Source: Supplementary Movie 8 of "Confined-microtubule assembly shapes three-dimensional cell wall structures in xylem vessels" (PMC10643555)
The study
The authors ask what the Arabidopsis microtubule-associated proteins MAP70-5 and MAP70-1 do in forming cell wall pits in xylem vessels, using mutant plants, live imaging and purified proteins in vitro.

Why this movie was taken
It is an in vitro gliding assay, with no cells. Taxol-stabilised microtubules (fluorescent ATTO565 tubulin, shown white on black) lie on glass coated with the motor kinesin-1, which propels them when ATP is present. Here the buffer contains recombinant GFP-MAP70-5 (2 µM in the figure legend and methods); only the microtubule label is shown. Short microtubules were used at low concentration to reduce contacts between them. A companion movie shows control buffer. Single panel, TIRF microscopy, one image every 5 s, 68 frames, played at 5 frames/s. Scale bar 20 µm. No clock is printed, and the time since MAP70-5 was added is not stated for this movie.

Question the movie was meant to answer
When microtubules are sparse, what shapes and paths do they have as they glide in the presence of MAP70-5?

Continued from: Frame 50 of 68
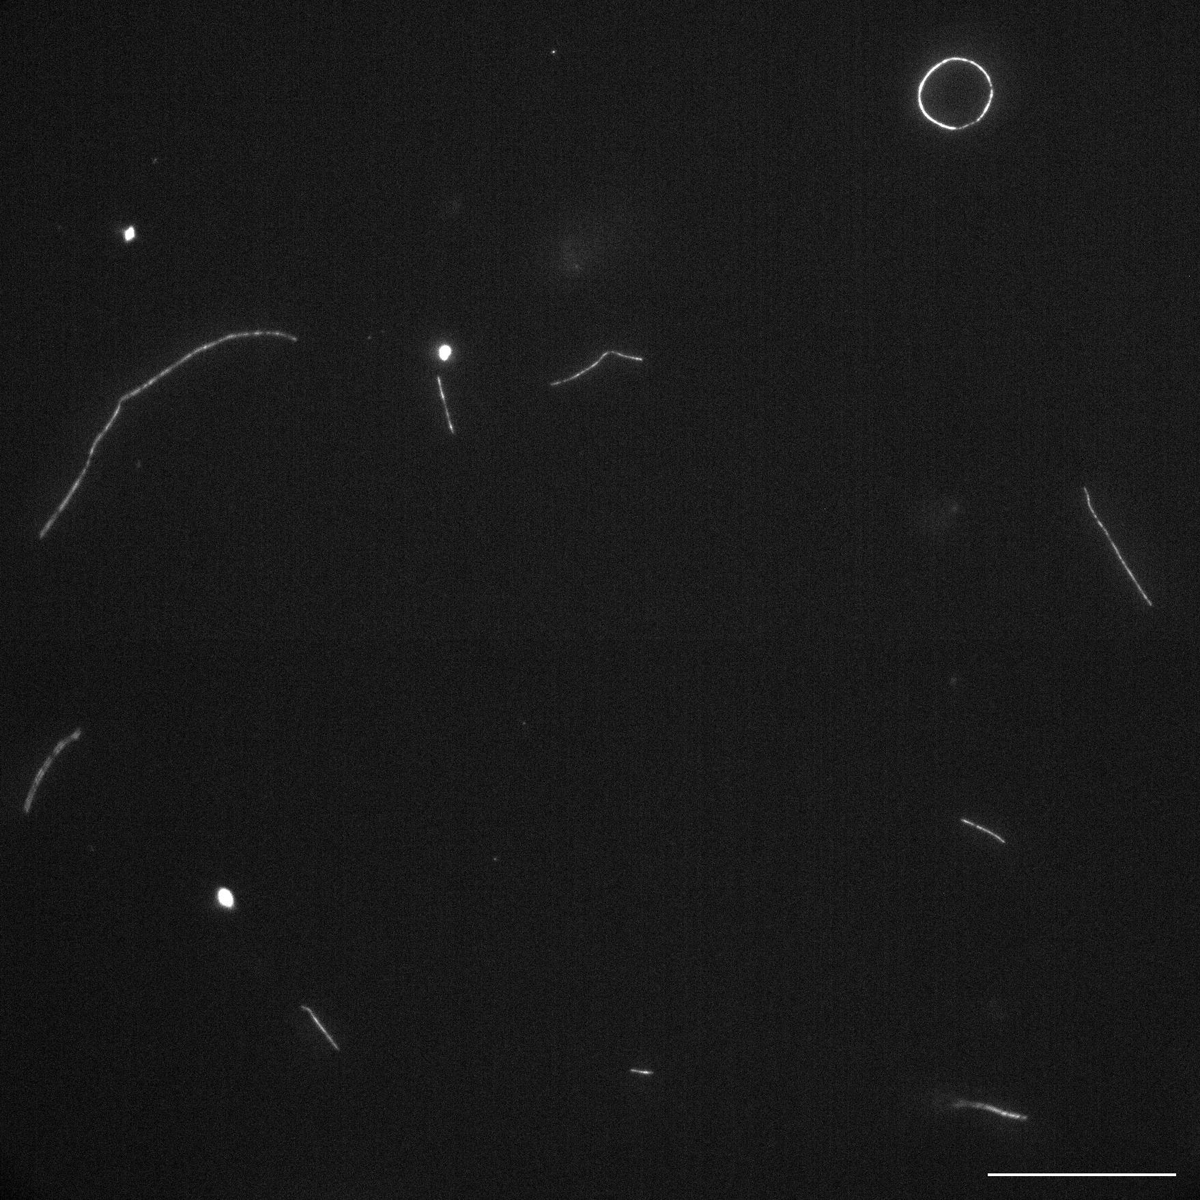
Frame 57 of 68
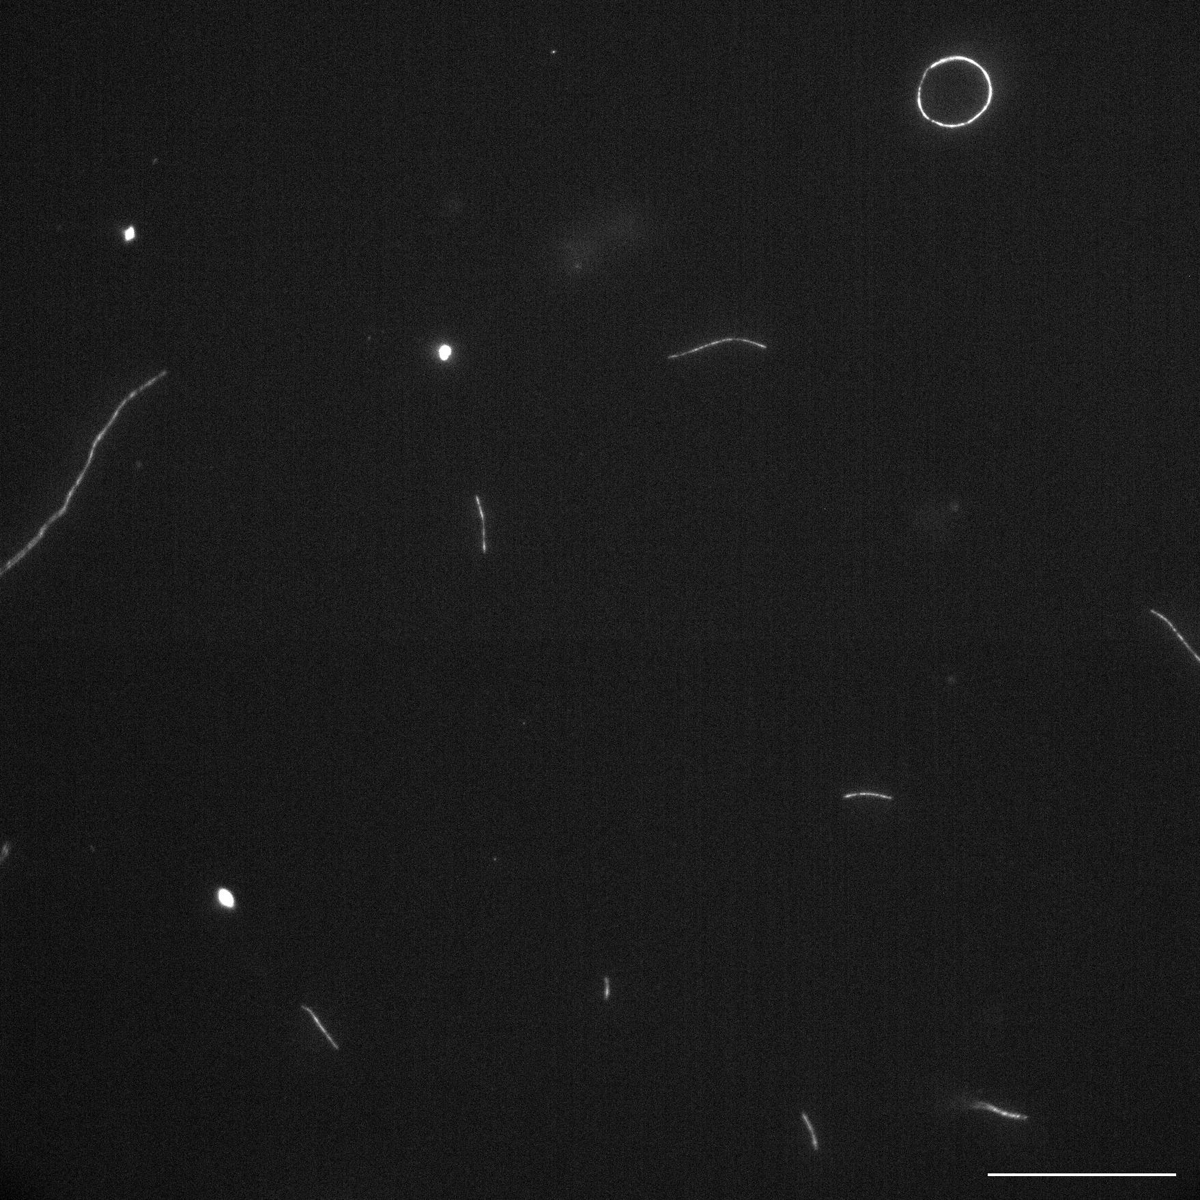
Kinesin-1 still drives most free microtubules at about 0.4 µm/s, but the shortest briefly stalls and pivots. It first swings about 40° clockwise at full speed, then slows to about half speed for roughly 10 s while holding its heading, swivels a further 50° or so clockwise within one 5 s step, and glides off almost straight. No neighbour or aggregate is visible there. It was probably held by an inactive motor or surface defect and swung about that point until other motors pulled it free, so this sharp turn is not evidence of MAP70-5-stabilised curvature. The central filament's former neighbour bends anticlockwise, then clockwise, and the filament leaving the aggregate also weaves both ways. A newcomer at the lower edge curls about 40° anticlockwise within 10 s.

The central filament threads out of view along its fixed track; its sharp kink softens in place while a new one forms nearer its front, again suggesting local compression and elastic release. The tail of the filament leaving at the right edge likewise buckles and relaxes.

The hooked filament's remnant shows a longer blurred rear while its front stays put, suggesting that more of it has lifted off the motors. The ring stays closed.

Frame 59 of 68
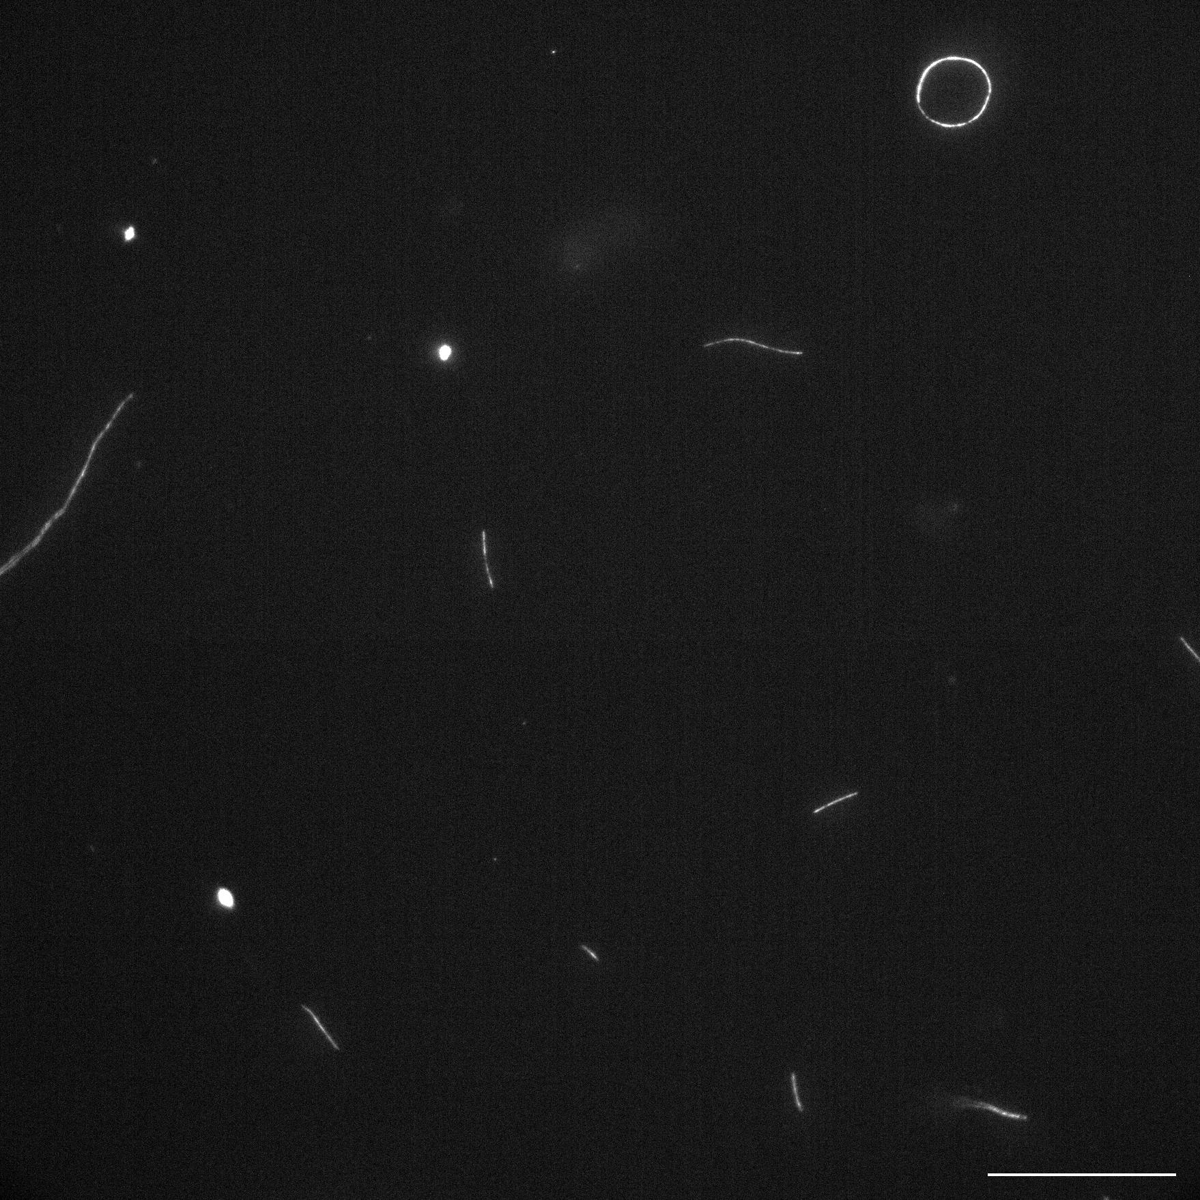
Kinesin-1 keeps the free microtubules gliding at about 0.4 µm/s, and the shortest is back at normal speed and reverses again. It swings about 45° anticlockwise over 10 s without contact, so the heading it took after its pivot did not last. The newcomer near the lower edge also reverses, easing about 15° clockwise after its anticlockwise curl, while another short filament bends anticlockwise and then lies straight along its new heading. Such changes fit a MAP70-5-bound filament rolling or changing its bend, but tip wandering remains an equally simple explanation.

The longer uncrowded filament near the top slides through an almost stationary crest as its front levels out, making a shallow S. The central filament's tail likewise follows its motor-held track and its remaining bends hold their places, whereas the right-edge filament's tail straightens as it leaves, consistent with elastic release. The straight filament and the hooked filament's remnant stay held. The ring remains closed at about 7.3 µm across, and is still the only stable loop.

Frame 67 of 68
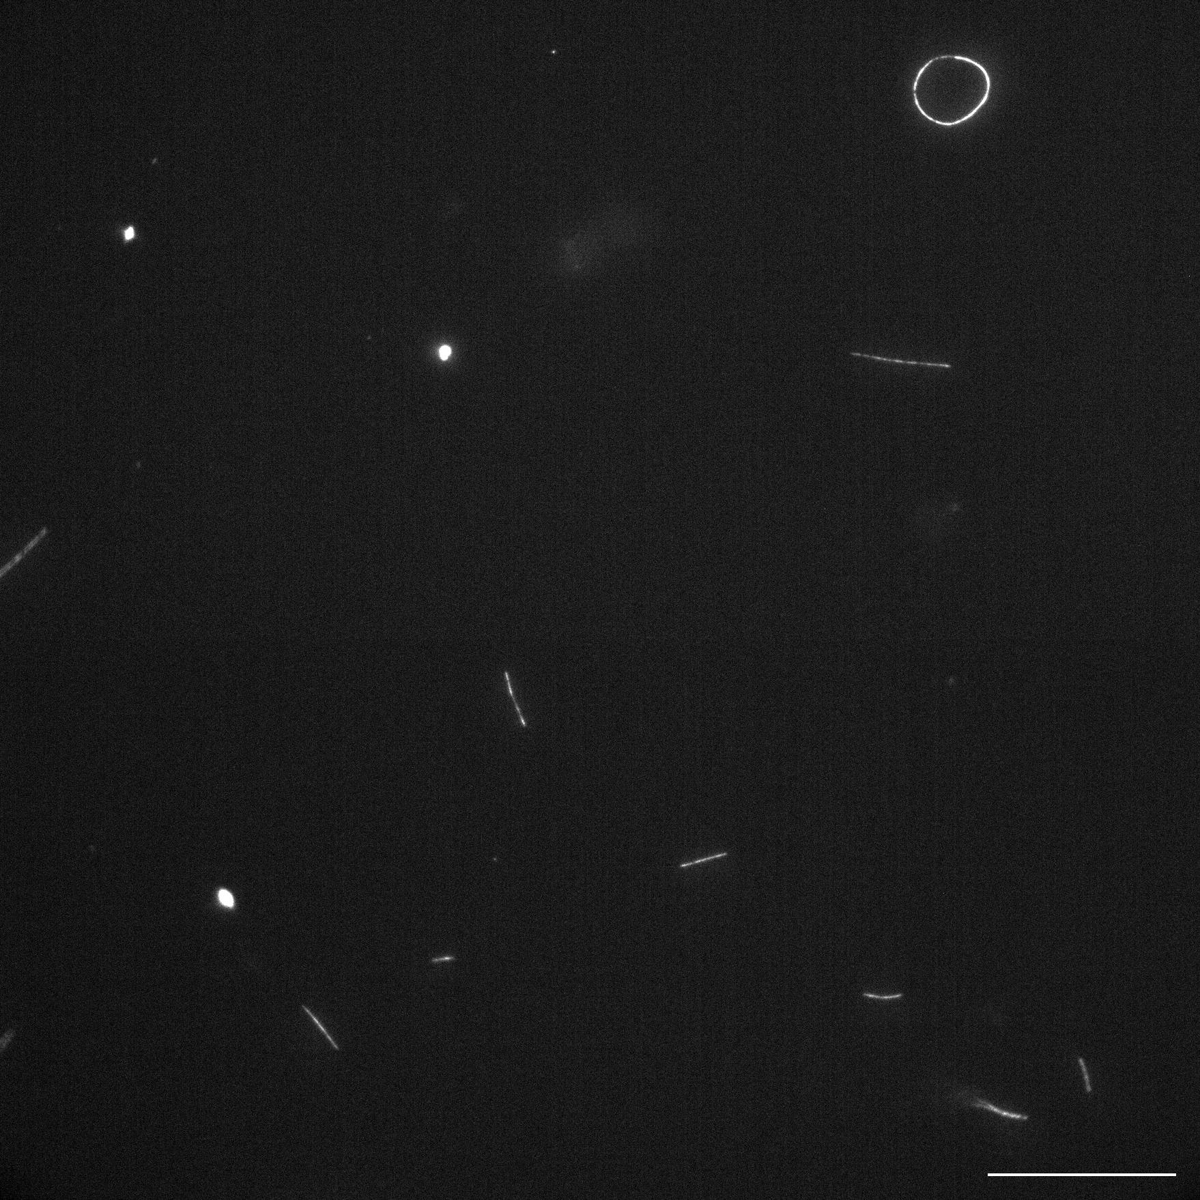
Kinesin-1 keeps the free microtubules gliding at about 0.4 µm/s, and uncontacted short filaments still carve sustained bends that later reverse. The filament that entered at the lower edge turns about 110° clockwise over roughly 35 s, on an arc near 7 µm radius like the shortest filament's earlier arcs, before its front flicks anticlockwise in the last step. The shortest swings about 60° anticlockwise, 45° clockwise, then anticlockwise again. Two others weave more gently both ways. Curved gliding without a fixed hand is therefore common here, as MAP70-5-stabilised curvature with occasional rolling would give, but tip wandering and the missing control leave the cause open.

Bends are also lost: the longer filament near the top glides out of its S and becomes almost straight, so MAP70-5 does not lock it into a curved shape. The ring stays closed at about 8 µm across, slightly flattened on one side, still the only stable loop. The straight filament and the hooked filament's remnant remain held.

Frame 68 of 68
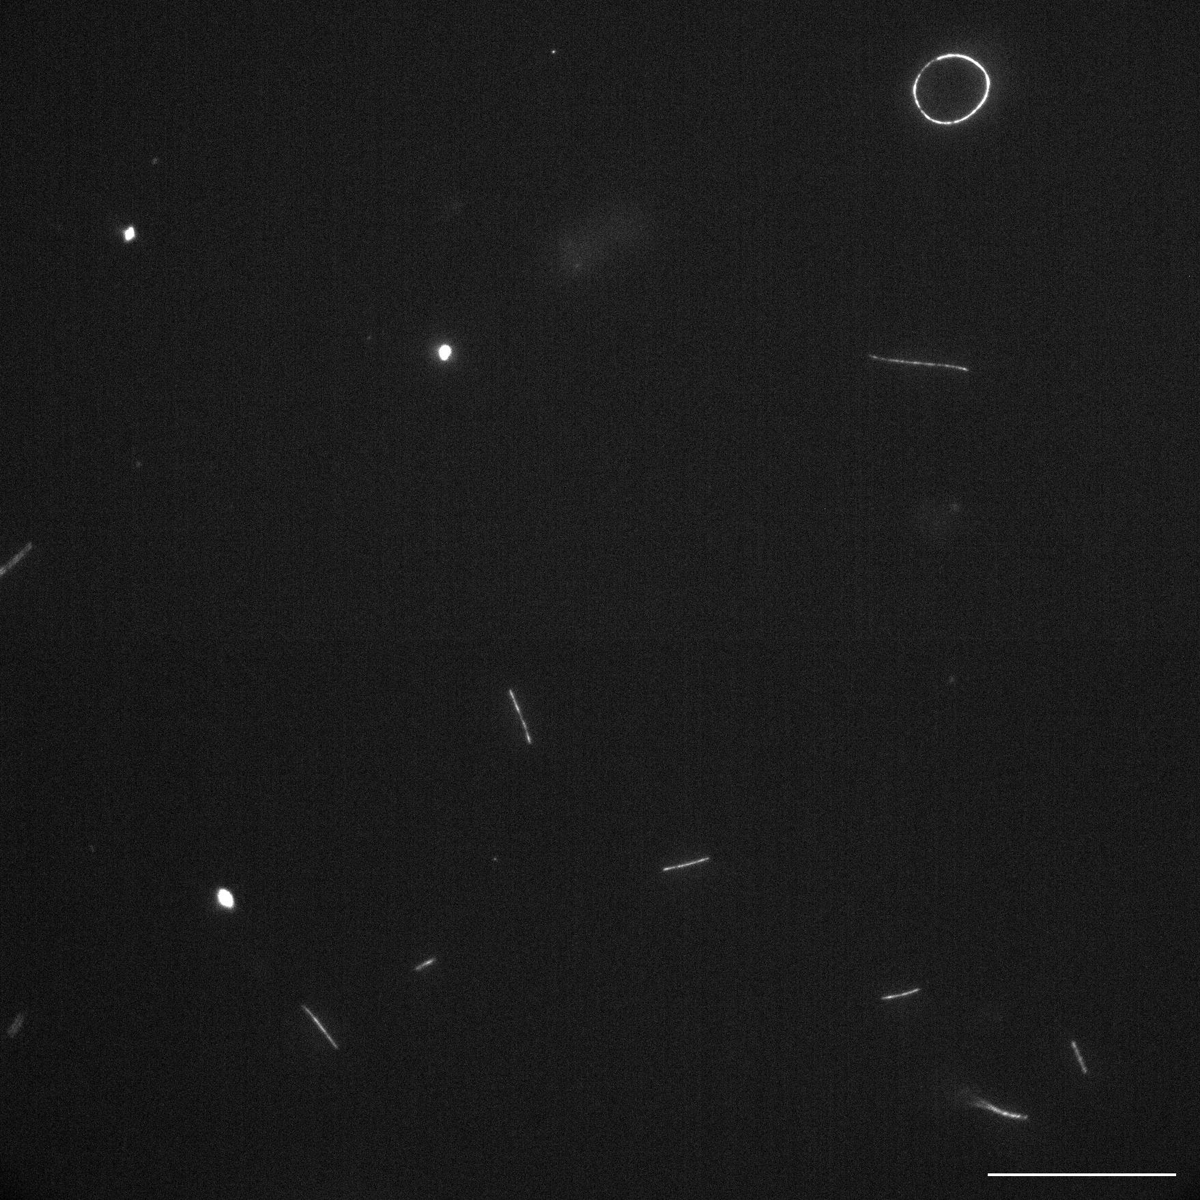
Kinesin-1 is still driving the free microtubules at about 0.4 µm/s in the final step, with no sign that MAP70-5 stalls them. The shortest turns about 15-20° more anticlockwise without contact, extending the turn under way in my last note. The bowed filament near the lower edge follows its front through the new anticlockwise bend and straightens as its body swings onto that heading, so last frame's flick marked a real change of path. Others run almost straight.

The ring stays closed at about 7.5 µm across, its uneven label still shifting anticlockwise, while the stuck filament and the hooked remnant remain held.

Over the movie, sparse microtubules bend, weave and reverse without touching. The shortest drew one complete circle on its own and then left it, whereas the ring, already present at the start, circles stably to the end. MAP70-5 may make these microtubules easier to bend or favour reversible curvature, but attributing either to it requires the control movie. The few resolved crossings showed no lasting crosslinking.

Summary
Surface-bound kinesin-1 uses ATP to push taxol-stabilised microtubules across the glass, minus end leading. After a slow first interval shared by all filaments, free ones glide at about 0.4 µm/s to the end (335 s), so MAP70-5 does not stall them. A filament's leading tip usually chooses the path, and motors hold the following body to it. The shortest filament (2.5 µm) shows the longest bend: between about 120 and 230 s it turns about 370° without contact and crosses its own earlier track, drawing a circle about 13 µm across, then turns back. Around 260 s it stalls briefly and pivots. Others arc or weave both ways, while some straighten.

Compression adds another kind of bend. Where a front lags, motors push the rear into it and the body buckles: the hooked filament coils by 65 s, opens, and seems to break around 185–200 s. Other buckled tails spring straight, as an elastic filament should. At crossings near 55 and 200 s, filaments pass and separate. One closed ring, about 7.4 µm across and present from the start, circles in place about six times, once every 57 s.

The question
In MAP70-5, sparse microtubules range from nearly straight to arced, S-shaped or kinked, and many follow curved, reversing paths without touching a neighbour. Free arcs reach radii of about 6–8 µm. One closes into a full loop (frames 25–47) but does not last; only the ring does. Since filaments bend while isolated, collisions or bundling are not required. The control movie (Supplementary Movie 7) supports an effect: over 5 µm of path, headings change by a median of about 10° here and 4.5° in control, or 8° and 4° among filaments longer than 9 µm, and no ring or completed loop was found in the control. The contrast is one of degree. Short control filaments also arc, by up to about 180° in one case, control filaments glide more slowly (about 0.3 µm/s), and each condition is a single field, so the cause is supported but not proved.

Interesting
1. Turns last from tens of seconds to nearly two minutes, then reverse, with no common hand. A curved filament may roll as it glides, flipping its bend; independent tip swings could also do this. The reversals are clear, the cause uncertain. Speckle-labelled or quantum-dot-tagged microtubules would show rolling, and curvature autocorrelation over many filaments with and without MAP70-5 would test persistence.

2. The ring is tighter (radius about 3.7 µm) and far more stable than any free arc. Its label is close to one filament's worth at a single gap and about two or more elsewhere, and the whole pattern circles together at gliding speed. It is therefore probably a filament wrapped about twice on itself, or a bundle, perhaps crosslinked by MAP70-5. Its persistence is certain, the crosslinker a guess. Imaging GFP-MAP70-5 and filming from protein addition would show how it forms and closes.

3. Slowed or pinned filaments buckle into short kinks and recover. Control filaments also buckle and kink, so this alone does not show softening by MAP70-5. In other gliding assays, pinned tips account for nearly all microtubule breakage (PMC9719553), as the hooked filament may illustrate. Buckle wavelengths across MAP70-5 and kinesin densities, plus persistence lengths measured without motors, would separate stiffness from motor spacing.

